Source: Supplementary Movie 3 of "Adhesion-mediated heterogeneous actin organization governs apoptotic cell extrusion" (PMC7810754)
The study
The authors trigger apoptosis in single cells of MDCK (dog kidney epithelial) monolayers, usually with a UV laser, and study how the neighbours' actin, cell-cell adhesion and cell-substrate adhesion take part in expelling the dying cell.

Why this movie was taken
It compares monolayers with altered cell-cell junctions. α-catenin-knockdown cells were rescued with different GFP-tagged α-catenin constructs: wild type (αcat-WT) and mutants, including ΔMod (constitutively binds vinculin) and, according to the text, L344P (cannot bind vinculin). Clips play one after another; the label at the bottom names the construct, and the clock appears to restart with each clip. Green: GFP-α-catenin. Magenta: mApple-actin. Expression varies between cells, and some look dark. Left panel: basal plane; right panel: apical plane (average of 2.5-5 µm above basal). The asterisk marks the dying cell; other arrows are the authors' annotations. Confocal time-lapse, time in minutes, scale bar 10 µm.

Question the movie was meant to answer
How does actin in the neighbouring cells behave around a dying cell, at each plane, and does this differ between α-catenin constructs?

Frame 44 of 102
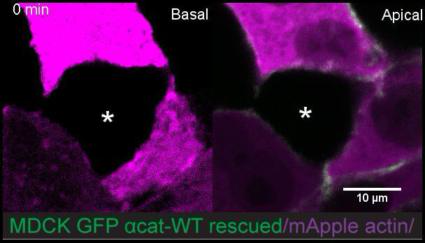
The MDCK monolayer is a sheet of kidney epithelial cells held together by E-cadherin junctions. In these junctions α-catenin links the cadherin-β-catenin complex to actin and, when tension unfolds it, exposes a binding site for vinculin, which reinforces that link. When one cell undergoes apoptosis, its neighbours must expel it while keeping the barrier sealed. In other work they do so by crawling beneath it on basal lamellipodia, by contracting an actomyosin cable around it, or both. Here wild-type GFP-α-catenin replaces the depleted protein, giving the reference for constructs with altered vinculin binding.

At 0 min the marked cell still fills its place and the neighbours have not visibly responded. It looks empty probably because it expresses little mApple-actin, so actin along its border can be assigned to the neighbours. Apically, α-catenin lines cell-cell contacts, including the border with the upper neighbour, and is stronger near some vertices where cells meet, so the junctions appear intact. Basally, the neighbours end at fairly smooth edges, with no clear lamellipodium beneath the dying cell. No continuous actin ring stands out in either plane, although saturation in the upper neighbour would hide basal actin structure there, and the unlabelled left neighbour cannot be judged.

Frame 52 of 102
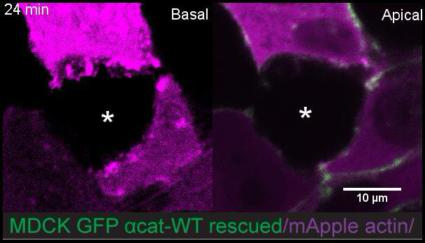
The neighbours have begun crawling under the dying cell, while its apical outline shows no constriction. By 9 min the upper neighbour's smooth basal edge has turned ragged. By 21-24 min it has pushed thin, uneven sheets with actin-rich clumps about 2-3 µm into the space, partly filling its concave edge. These look like ruffling lamellipodia, probably driven by Rac and Arp2/3-dependent actin branching, although neither is imaged. The right neighbour responds earlier: actin foci line its edge at 3 min, then shift and remain mainly at its two ends, with little net advance.

Apically, wild-type α-catenin still marks the neighbours' junctions, notably the vertices, consistent with persistent adhesion. Actin spots along the upper border are clearest at 3-15 min but form no continuous ring, and the outline becomes rounder and slightly wider. Contraction therefore does not dominate yet. The widening could reflect the dying cell rounding or bulging upward, or slack in the neighbours; two planes cannot distinguish these.

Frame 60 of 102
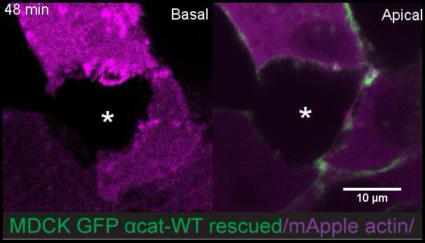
The neighbours are still crawling under the dying cell, now with advance from a second side, and the apical border has begun to tighten on one flank. The upper neighbour's protrusions remain unstable: one at its left corner extends at 27-36 min, then withdraws. By 48 min a new one with a curved, actin-rich front has formed mid-edge, as in a ruffling lamellipodium. The right neighbour makes a transient actin-rich arc at its lower end at 27 min, then by 45-48 min its lower flank has moved about 2-3 µm inward, so the basal gap narrows unevenly.

Apically, the right neighbour's border changes from bowed outward to nearly straight, and α-catenin brightens in patches along it and at both end vertices. This fits rising junctional tension, with α-catenin perhaps clustering to bear the load, though myosin and vinculin are not imaged; relaxation of the dying cell's bulge could also contribute. The other borders barely move and no continuous actin ring appears, so crawling still leads.

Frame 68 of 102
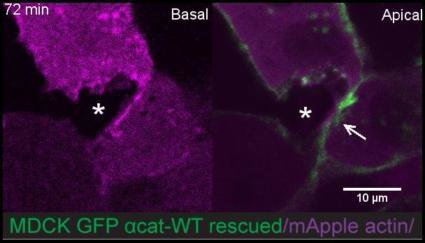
The neighbours shift from slow crawling to faster closure, and an actin cable now forms in the right neighbour. Crawling continues until 57 min: the upper neighbour's front gains about 1 µm and the basal gap loses about a sixth of its area, while the apical outline hardly changes. At 60 min actin abruptly thickens basally along the upper and right neighbours' edges. By 63 min the right neighbour's actin is a clumpy band, and by 69-72 min a thin, straight cable. This suggests branched lamellipodial actin giving way to bundled, probably myosin-driven contractile actin. The cable is partial: the upper neighbour's edge stays ragged and its actin clumps fade.

Between 57 and 72 min the basal gap halves and the apical opening narrows from about 16 to 10 µm, so closure now involves both planes, though contraction of the dying cell could help. Actin lines the right apical border at 60-63 min and still edges it at 72 min (arrow). Beside it, α-catenin has spread from the upper vertex into a thick streak, consistent with adhesion reinforced under load. Below, α-catenin follows what is probably a new contact between the right and lower-left neighbours, sealing the gap from the bottom upward. Along the upper border α-catenin becomes patchy, perhaps as contact with the dying cell loosens.

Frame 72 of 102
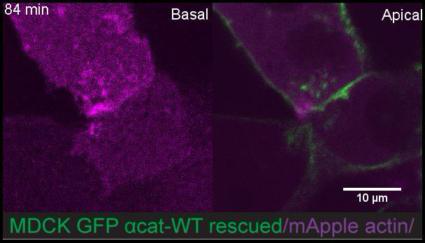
The neighbours complete closure by crawling and contracting together, sealing the basal side before the apical one. By 75 min the right neighbour's basal cable has thickened and lengthened. The upper neighbour rebuilds its actin clumps into a ragged, advancing front by 78 min, so the cable did not replace crawling. By 81 min the two have met basally, leaving only a small pocket, while the apical opening is still about 6 µm wide. This order would squeeze the dying cell upward, although its expelled body is not visible.

Apically, actin lines much of the opening from 75 to 81 min as it rounds and shrinks, as expected under contractile, probably myosin-driven tension. It closes by 84 min, leaving an actin patch where the neighbours meet. Basal actin then dwindles to short remnants, suggesting disassembly once the gap closes. α-catenin now follows the upper-right contact toward this patch, consistent with a lengthening junction. Puncta inside the upper neighbour may be internalised remnants of its lost border with the dying cell.

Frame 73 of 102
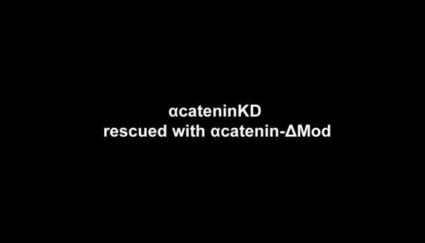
No cells are shown here: the wild-type clip has ended and a title card introduces a different monolayer, in which α-catenin-depleted cells are rescued with ΔMod. Nothing can therefore be read as a continuation of the closure just seen.

The biological change is in the junction's force sensor. Wild-type α-catenin exposes its vinculin site when tension unfolds it, whereas ΔMod binds vinculin constitutively, so the junction-actin link should be reinforced even at low tension. If the loss of junctional tension around a dying cell normally helps free the neighbours to crawl, ΔMod might suppress or delay basal lamellipodia and favour an apical, contractile actin cable; this is a prediction, not an observation.

The wild-type reference is ragged basal protrusion from 9 min, a partial basal cable by 69-72 min and apical closure by 84 min. With one extrusion per clip, the type and location of actin structures will be more informative than small timing differences.

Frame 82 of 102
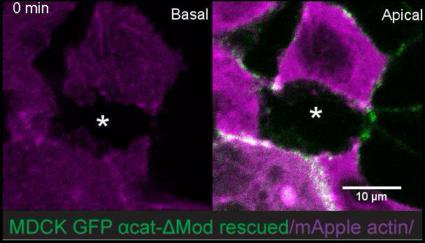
The ΔMod monolayer starts with intact junctions and no visible contractile ring around the marked cell. Apically, ΔMod α-catenin is concentrated at contacts between neighbours, notably between the left and lower ones, and at the vertices beside the dying cell. The mutant therefore reaches junctions and probably supports adhesion. It is faint and patchy along most of the dying cell's own border; this could reflect early loosening or low expression in that cell. Vinculin is not imaged, so constitutive binding is assumed.

Neither plane shows a continuous actin cable; the dim basal actin is mostly diffuse, with a few fine fibres in the upper neighbour. That neighbour's uneven basal edge already lies roughly 3 µm further under the dying cell than its apical border. A thin, faint sheet about 2-3 µm deep also reaches in along the lower-left flank. Both may be early protrusions or simply slanted cell-cell contacts, so only later advance can count as crawling. The right-hand cells lack visible mApple-actin, leaving their response hard to judge.

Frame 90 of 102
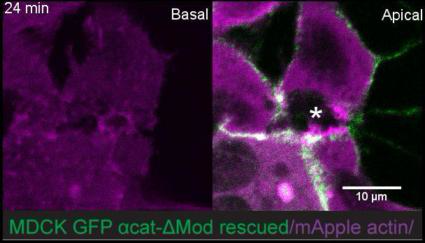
The ΔMod neighbours close rapidly, combining contractile-looking actin at both planes with thin basal protrusions. Until 12 min they change modestly: an actin focus appears near the right vertex by 9 min, the lower border straightens into two segments and the apical opening loses about a quarter of its area. At 15 min actin abruptly thickens along the lower and upper-right apical borders while the opening drops to about a third of its 12 min area. Basally, actin now edges a smaller, rounder gap (arrows), suggesting a partial, probably myosin-driven cable. The left side lacks a clear band, so the ring is incomplete. Crawling is not absent: the thin sheet on the lower-left flank carries uneven actin ridges at 15-18 min and fills much of that side by 21 min, as a ruffling lamellipodium would.

By 24 min only small basal pockets remain, whereas the apical opening is still about 8 µm wide. Closure is therefore basal-first here too, and ΔMod does not delay it. Strong α-catenin along the flattened lower border fits a loaded, vinculin-reinforced junction, though neither tension nor vinculin is imaged. α-catenin extending down from the upper-left vertex probably marks contact between converging neighbours.

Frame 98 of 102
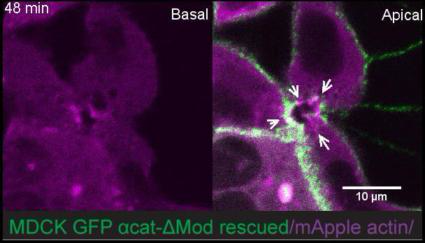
The ΔMod neighbours squeeze the apical opening almost shut with a segmented actin ring. Its right corner closes first: between 27 and 33 min the upper and lower-right neighbours converge, and the opening rounds from about 9 to 5-6 µm. Thick actin lies on that flank, with another patch in the left neighbour. After a slower phase to 39 min, the opening falls to 3-4 µm by 48 min, and actin now edges most of it. This suggests contractile segments, probably myosin-driven, joining across neighbours.

ΔMod α-catenin thickens along the left flank and lower-left contact, consistent with junctions anchoring the ring, although a slanted contact in the averaged planes would also look broad.

Basally, the neighbours have reduced the gap to narrow slits by 27-30 min, well before the apical opening closes. From 33 min two dark holes appear under that opening, with actin on their edges, brightest in a short streak at 45 min. Nuclei also come into view in this plane, so it now probably samples the cells higher up; the holes are more likely the lower part of the closing opening than a basal gap that reopened.

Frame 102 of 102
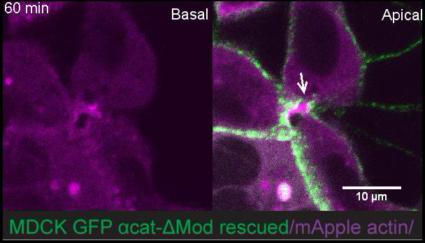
The ΔMod neighbours draw the segmented actin ring together into one compact patch, leaving a small pocket that has not closed when the clip ends. By 54 min actin has condensed where the upper and lower-right neighbours meet (arrow), and by 57-60 min it continues as an arc along the left flank. The apical opening shrinks from 3-4 to about 2 µm, beside this patch. ΔMod α-catenin lies on both sides of the actin, as expected if junctions anchor a contracting, probably myosin-driven, structure and new neighbour-neighbour contact is forming.

In the basal panel actin brightens around a pocket of about 2 µm, almost encircling it at 57 min. This pocket lies directly under the apical one and actin gathers beside both, so the two views probably cut the same closing structure; nuclei are now obvious in the basal panel, which no longer samples the cell base cleanly. The persistent pocket is therefore not good evidence that the base stayed open. The late stage looks contractile, but the frames cannot show whether constitutive vinculin binding caused this.

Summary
When an MDCK cell dies, its neighbours must expel it without opening the barrier. They can crawl beneath it on branched-actin lamellipodia or contract actin around it, while cadherin-catenin junctions link the neighbours mechanically.

With L344P, shown first in the file, clear ruffling lamellipodia extended from several neighbours from 6-9 min and met basally by about 18-24 min. Thick actin also lined the lower-right apical border at 12-18 min. The apical opening closed later, by about 36-39 min, leaving a small actin ring or patch.

With wild-type α-catenin, the neighbours mainly crawled at first: ragged basal protrusions appeared by 9 min and advanced unevenly until 57 min. At 60 min basal actin thickened abruptly, and by 69-72 min the right neighbour had formed a partial cable while the upper neighbour's edge stayed ragged. The basal side was nearly sealed by 81 min, and the apical opening closed by 84 min.

With ΔMod, apical actin thickened abruptly at 15 min as the opening shrank. Basally, a partial actin rim and thin, ruffled sheets narrowed the gap to small pockets by 24 min. A segmented apical ring then contracted, edging most of the opening by 48 min and gathering into a compact patch by 54-60 min. A pocket of about 2 µm remained when the clip ended.

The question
This movie answers the question partly. In all three clips the neighbours use both modes and the basal gap narrows to near closure before the apical opening does. What differs is the balance. L344P neighbours show the plainest lamellipodia (frames 11-15). Wild-type neighbours crawl slowly, then add a partial basal cable and apical actin (frames 44-72). ΔMod neighbours show the most extensive segmented apical ring, with only thin, dim basal protrusions (frames 82-102). This fits stronger junction-actin coupling favouring contraction, but it is one extrusion per construct, with different starting shapes and uneven expression. Basal actin is dim in the ΔMod clip, and its basal plane probably moved upward from about 33 min, so its late basal pockets cannot be read as an open base. Tension, myosin and vinculin are not imaged. In other work α-catenin L344P does not accumulate vinculin at cell boundaries (PMC10511042), consistent with its use here.

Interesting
1. Wild-type apical closure starts abruptly at about 60 min, when the opening loses roughly a quarter of its area in one 3 min step as actin thickens; ΔMod shows a similar step at 12-15 min. A shared trigger, such as contraction of the dying cell or a calcium or RhoA signal, could switch the neighbours. The timing is fairly secure, the cause unknown. Test with caspase, calcium and RhoA reporters, and optogenetic RhoA inhibition in the neighbours.

2. In wild type, one neighbour makes a cable while another crawls at the same gap. In other epithelial gaps, crawling prevails at convex edges and purse strings at concave ones (PMC12527913), yet here the upper neighbour starts crawling from a concave edge, so local junction tension may matter too. Confidence is moderate, because actin expression differs. Test by patterning cell shapes, and by laser-cutting edges with myosin and Arp2/3 labelled.

3. In ΔMod, apical closure comes in two phases: a sudden drop at 15 min, then a plateau to 24 min while the basal gap finishes narrowing. Crawling at the base may have to clear the way before the apical ring can tighten further. Confidence is low, with a single case. Test by blocking Arp2/3 during the plateau and following both planes in full image stacks.

